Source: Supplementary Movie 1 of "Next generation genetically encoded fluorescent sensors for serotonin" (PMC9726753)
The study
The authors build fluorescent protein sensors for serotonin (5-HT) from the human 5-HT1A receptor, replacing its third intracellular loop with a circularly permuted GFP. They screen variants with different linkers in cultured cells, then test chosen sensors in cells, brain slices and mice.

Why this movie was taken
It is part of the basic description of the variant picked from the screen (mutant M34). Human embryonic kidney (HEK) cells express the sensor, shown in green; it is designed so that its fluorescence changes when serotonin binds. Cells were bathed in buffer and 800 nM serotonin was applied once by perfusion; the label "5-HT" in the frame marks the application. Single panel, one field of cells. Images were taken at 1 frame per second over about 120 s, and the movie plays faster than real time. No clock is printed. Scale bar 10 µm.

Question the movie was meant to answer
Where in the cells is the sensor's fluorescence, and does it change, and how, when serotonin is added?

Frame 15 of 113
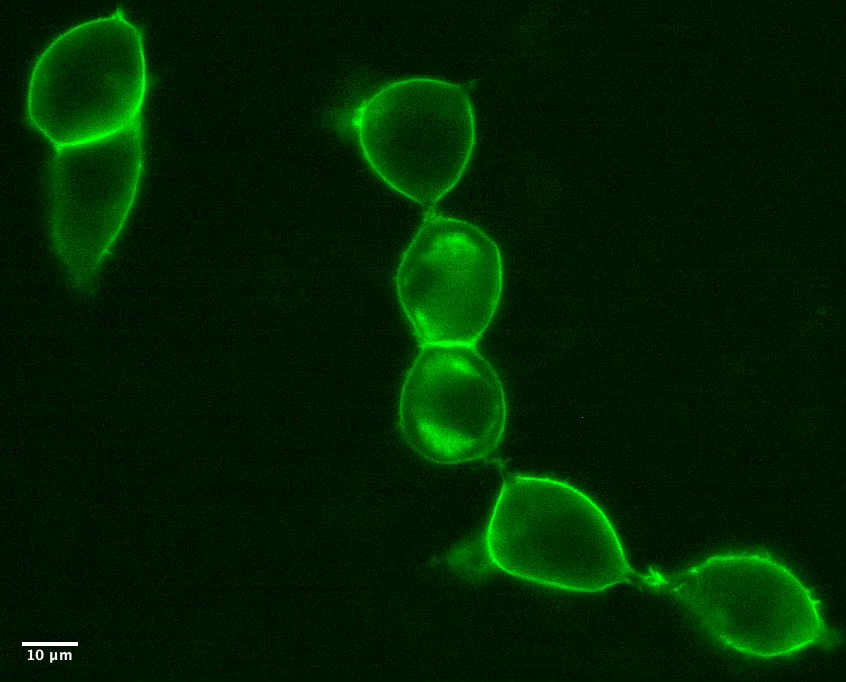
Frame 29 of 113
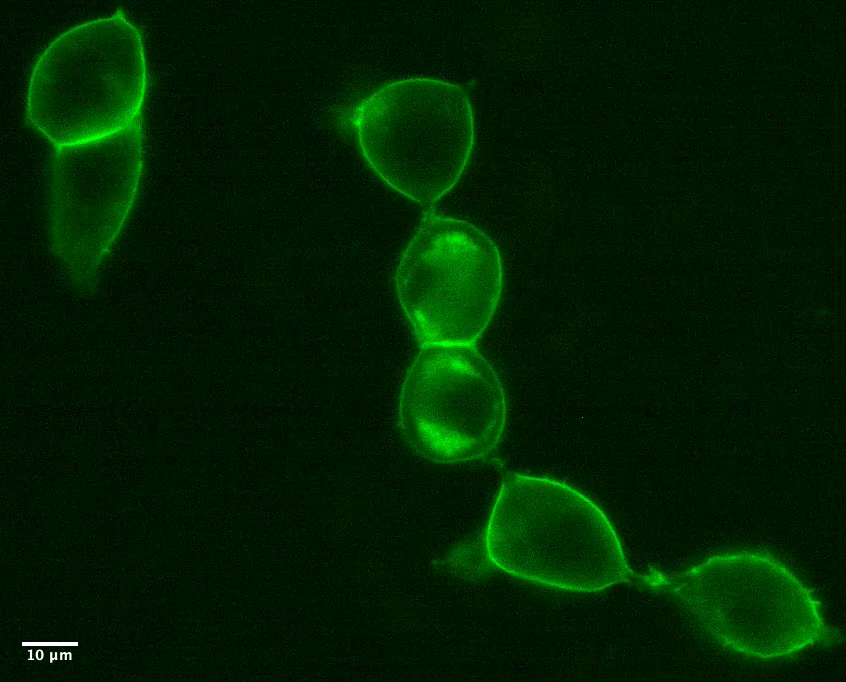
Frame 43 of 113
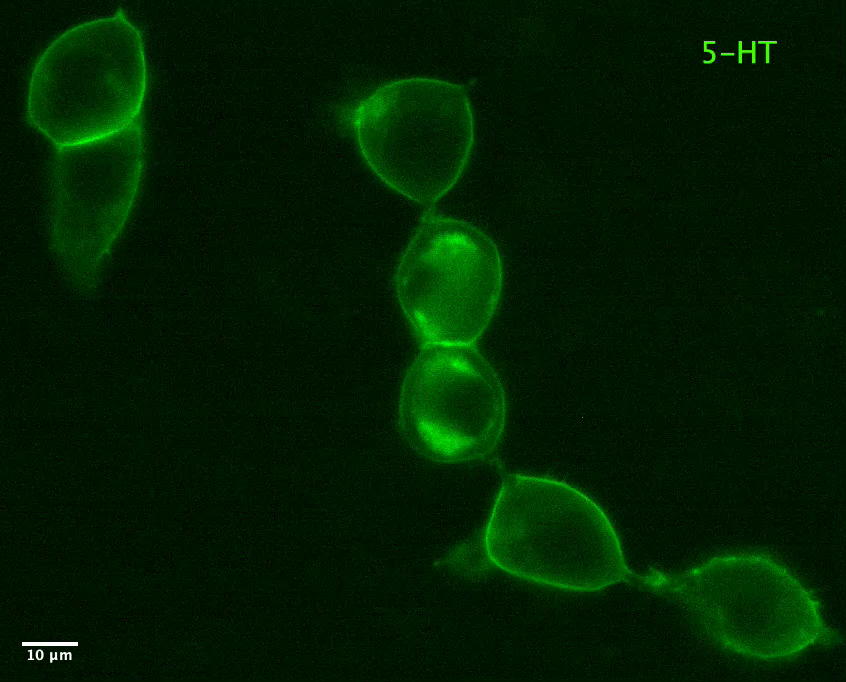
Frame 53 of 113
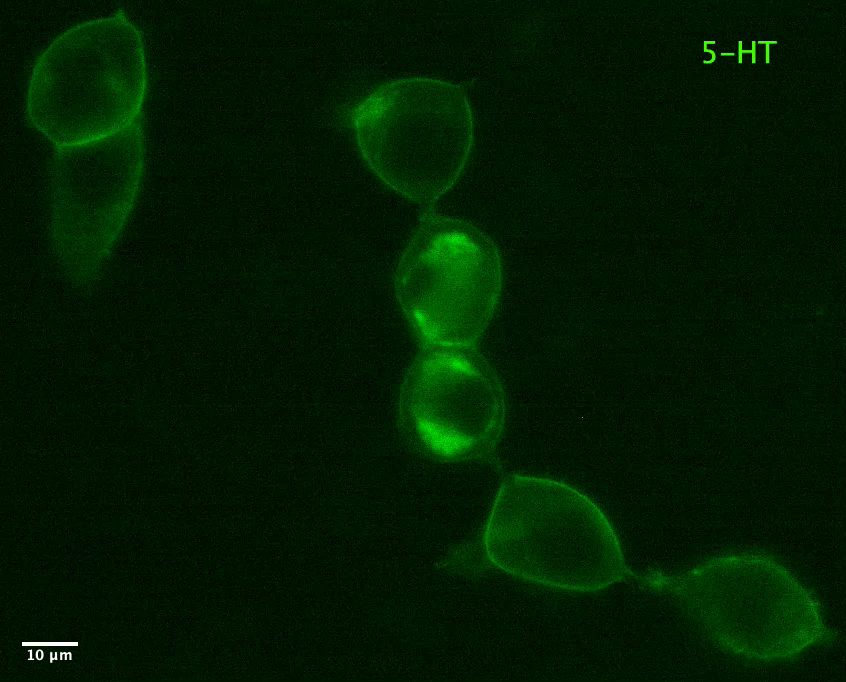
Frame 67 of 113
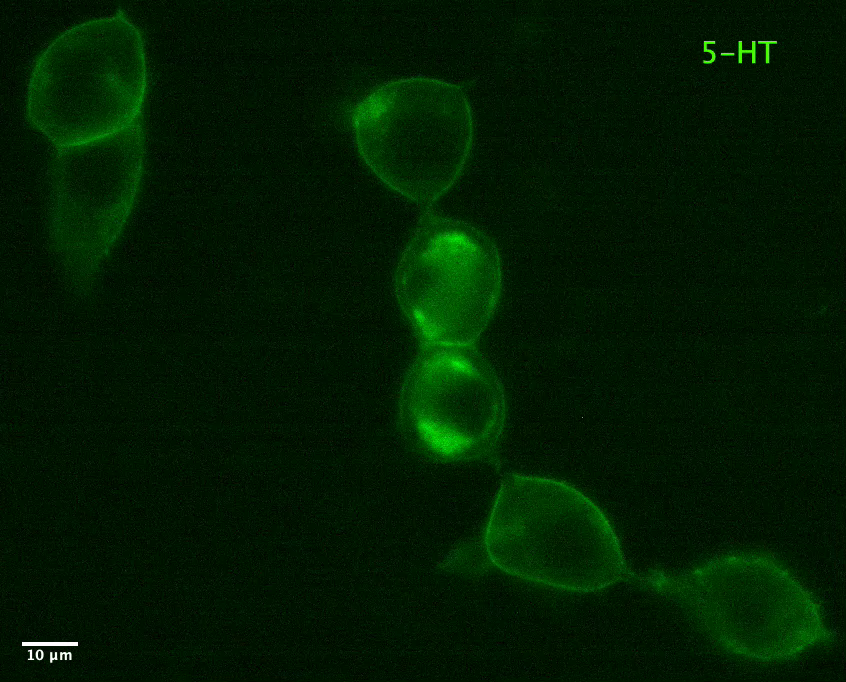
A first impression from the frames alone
The sealed contact darkens about 2 s after the free rims, perhaps too long for free diffusion and suggesting receptor-buffered entry of serotonin into the cleft. Seen: the contact still stands out in frames 43 to 49 while free rims have fallen; the notes measured its half-way point about 2 s after the rims. Established: a small molecule diffusing freely over a few micrometres needs well under a second. Inference: a narrow cleft alone explains the delay poorly. If the gap were about 20 nm (assumed, not measured), 800 nM would supply only about 10 serotonin molecules per square micrometre of contact. Densely expressed sensor on the two facing membranes could far outnumber that and soak up ligand as it enters. The delay would then reflect receptor density and cleft width, and sensor expression itself would be slowing ligand entry. The same could matter when such sensors are expressed in tight neuropil. Perfusion mixing and 1 s sampling limit confidence.

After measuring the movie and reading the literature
Serotonin sensor may slow serotonin between touching cells
When serotonin washed over cells carrying a tight-binding serotonin sensor, membrane pressed between two cells darkened seconds later than nearby open membrane in 13 of 14 contacts, but a weak-binding version lagged clearly in only 1 of 8, which suggests, without proving, that the sensor mops up serotonin on its way in.

The cause is not proven: no inert dye, same-cell dose series, expression comparison or cleft width is available, and two of three fits to high-affinity movies went against the simplest buffering model.

What is seen is firmer. In Movie 1 the free membranes of the paired cells darken together, half-way at frames 43.5-43.8; the membrane between them follows at 45.6, and still lags after surrounding glow is subtracted. Its ends darken first and its middle last. A partial dose from about frame 22, before the label, widens the gap: rims sit near half of their range at frames 33-39 while the contact has fallen only about a quarter.

Across high-affinity movies, 13 of 14 timed contacts lag: one in Movie 1, one in Movie 2 at all four applications, six of six in Movie 7, five of six in Movie 6, where one leads. An interior part is latest in 11 of 14; three darken from one end. With the low-affinity sensor, a point mutant of the same receptor given 200-1600 uM, seven of eight contacts lag by at most 0.4 s; one lags 1.8 s.

I infer that binding slows entry. An obstruction fitted in Movie 1 would predict 2.8-10 s in the low-affinity contacts; sensor binding predicts under 0.1 s. Movie 1 itself fits buffering better than obstruction (rms 0.057 vs 0.089), implying about 1,700 sensors per square micrometre if the gap is 20 nm, which nobody measured.

Against this, Movie 2 fits linear slow diffusion better. In Movie 7 the same buffer predicts 6-15 s, but 2.4-5.4 s is seen, and obstruction predicts this better. The centre lag is no shorter at 5 uM in Movie 2 than at 800 nM in Movie 1. Recovery in Movie 2 does not match the buffer model. Different expression or geometry might reconcile these, but dose, variant and cells change together, and another saturable sink is not excluded. I put binding in the cleft at about 70%.

The paper plots membrane traces per cell (Figs 1-3) and, after a reviewer's prompt, says generally that sensors can buffer their ligand, citing Armbruster et al. 2020. Armbruster showed buffering by a glutamate sensor through simulation and recordings. The principle is known; what appears new is seeing an affinity-linked inward lag at cell contacts in HEK cells. Relevance to brain tissue is untested.

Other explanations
1. Narrow or obstructed cleft without binding (about 12%). For: better fits in Movies 2 and 7. Against: predicts 2.8-10 s in L-sDarken contacts; 7 of 8 show at most 0.4 s. Survives only if those clefts were much more open; widths unmeasured.
2. Another saturable serotonin sink in the cleft, such as endogenous sites or uptake (about 8%). Also overwhelmed at 200-1600 uM, so L-sDarken does not exclude it. Against steady uptake: Movie 7 contacts fall to 0.35-0.41 of baseline, close to most rims. No direct test.
3. Display curve, saturation, out-of-focus light (about 4%). Lag survives flank subtraction; L-sDarken contacts in Movie 4 are about as bright (177-207) and 3 of 4 do not lag. But Movies 6 and 7 contacts have up to 8.7% and 5.2% saturated pixels, Movie 5 contacts are dimmer, and the fixed-display-curve test on Movie 1 was inconclusive (0.012 vs 0.004-0.015 for control rims).
4. Perfusion front (about 5%). Movie 1 rims agree within 0.3 s. In Movie 2 cells are reached at different times and one contact end precedes the mean rim; 3 of 14 contacts darken from one end only. It does not predict an interior bin latest in 11 of 14.
5. Slower sensor at contacts, movement or bleaching (about 1%). Does not give an inward front.

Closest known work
Nearest opened: PMC7255799 (Armbruster et al. 2020, eLife; keyword passages). iGluSnFR buffers glutamate, slowing its uptake and the signal, more at higher expression; simulation plus astrocyte transporter currents. Same: an expressed sensor delays its own ligand. Differs: released glutamate competing with uptake in tissue, not bath ligand entering a cell-cell contact; in the passages read, no imaged front.
PMC9726753 (source, opened): states the principle without measuring it.
PMC3093673 (opening only): analytical model of transmitter diffusion and binding in a junction.
PMC5643388 (opening only): incomplete antibody penetration into tumours; the analogy is mine.
PMC5823863 (opening only): local drug concentration at cell membranes.
Left as new, as far as nine title/abstract searches show: an imaged seconds-long inward lag at cell contacts, present with high-affinity and nearly absent with low-affinity versions of one sensor.

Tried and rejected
Rejected for the Movie 1 contact: drift and saturation, out-of-focus light, perfusion direction, free diffusion. Affinity-independent hindered diffusion is disfavoured by L-sDarken but fits Movies 2 and 7 better. Inconclusive: isotonic display-curve test. Not timeable: chain contact in Movie 1, too dim above its flanks.
Corrections to my first version: the second contact in Movie 2 is late relative to rims of its own cells (2.2-2.6 s), but it is uncertain as a contact and other cells in the field differ by as much, so it stays uncounted. Half-recovery in Movie 2 is later at the contact by about 1.7-3.6 s in the first three applications and 7-10 s in the noisy fourth, while the normalised comparison points the other way. The better fit of hindered diffusion in Movie 7 had been left out. Not testable: expression dependence, same-cell dose series, inert dye.

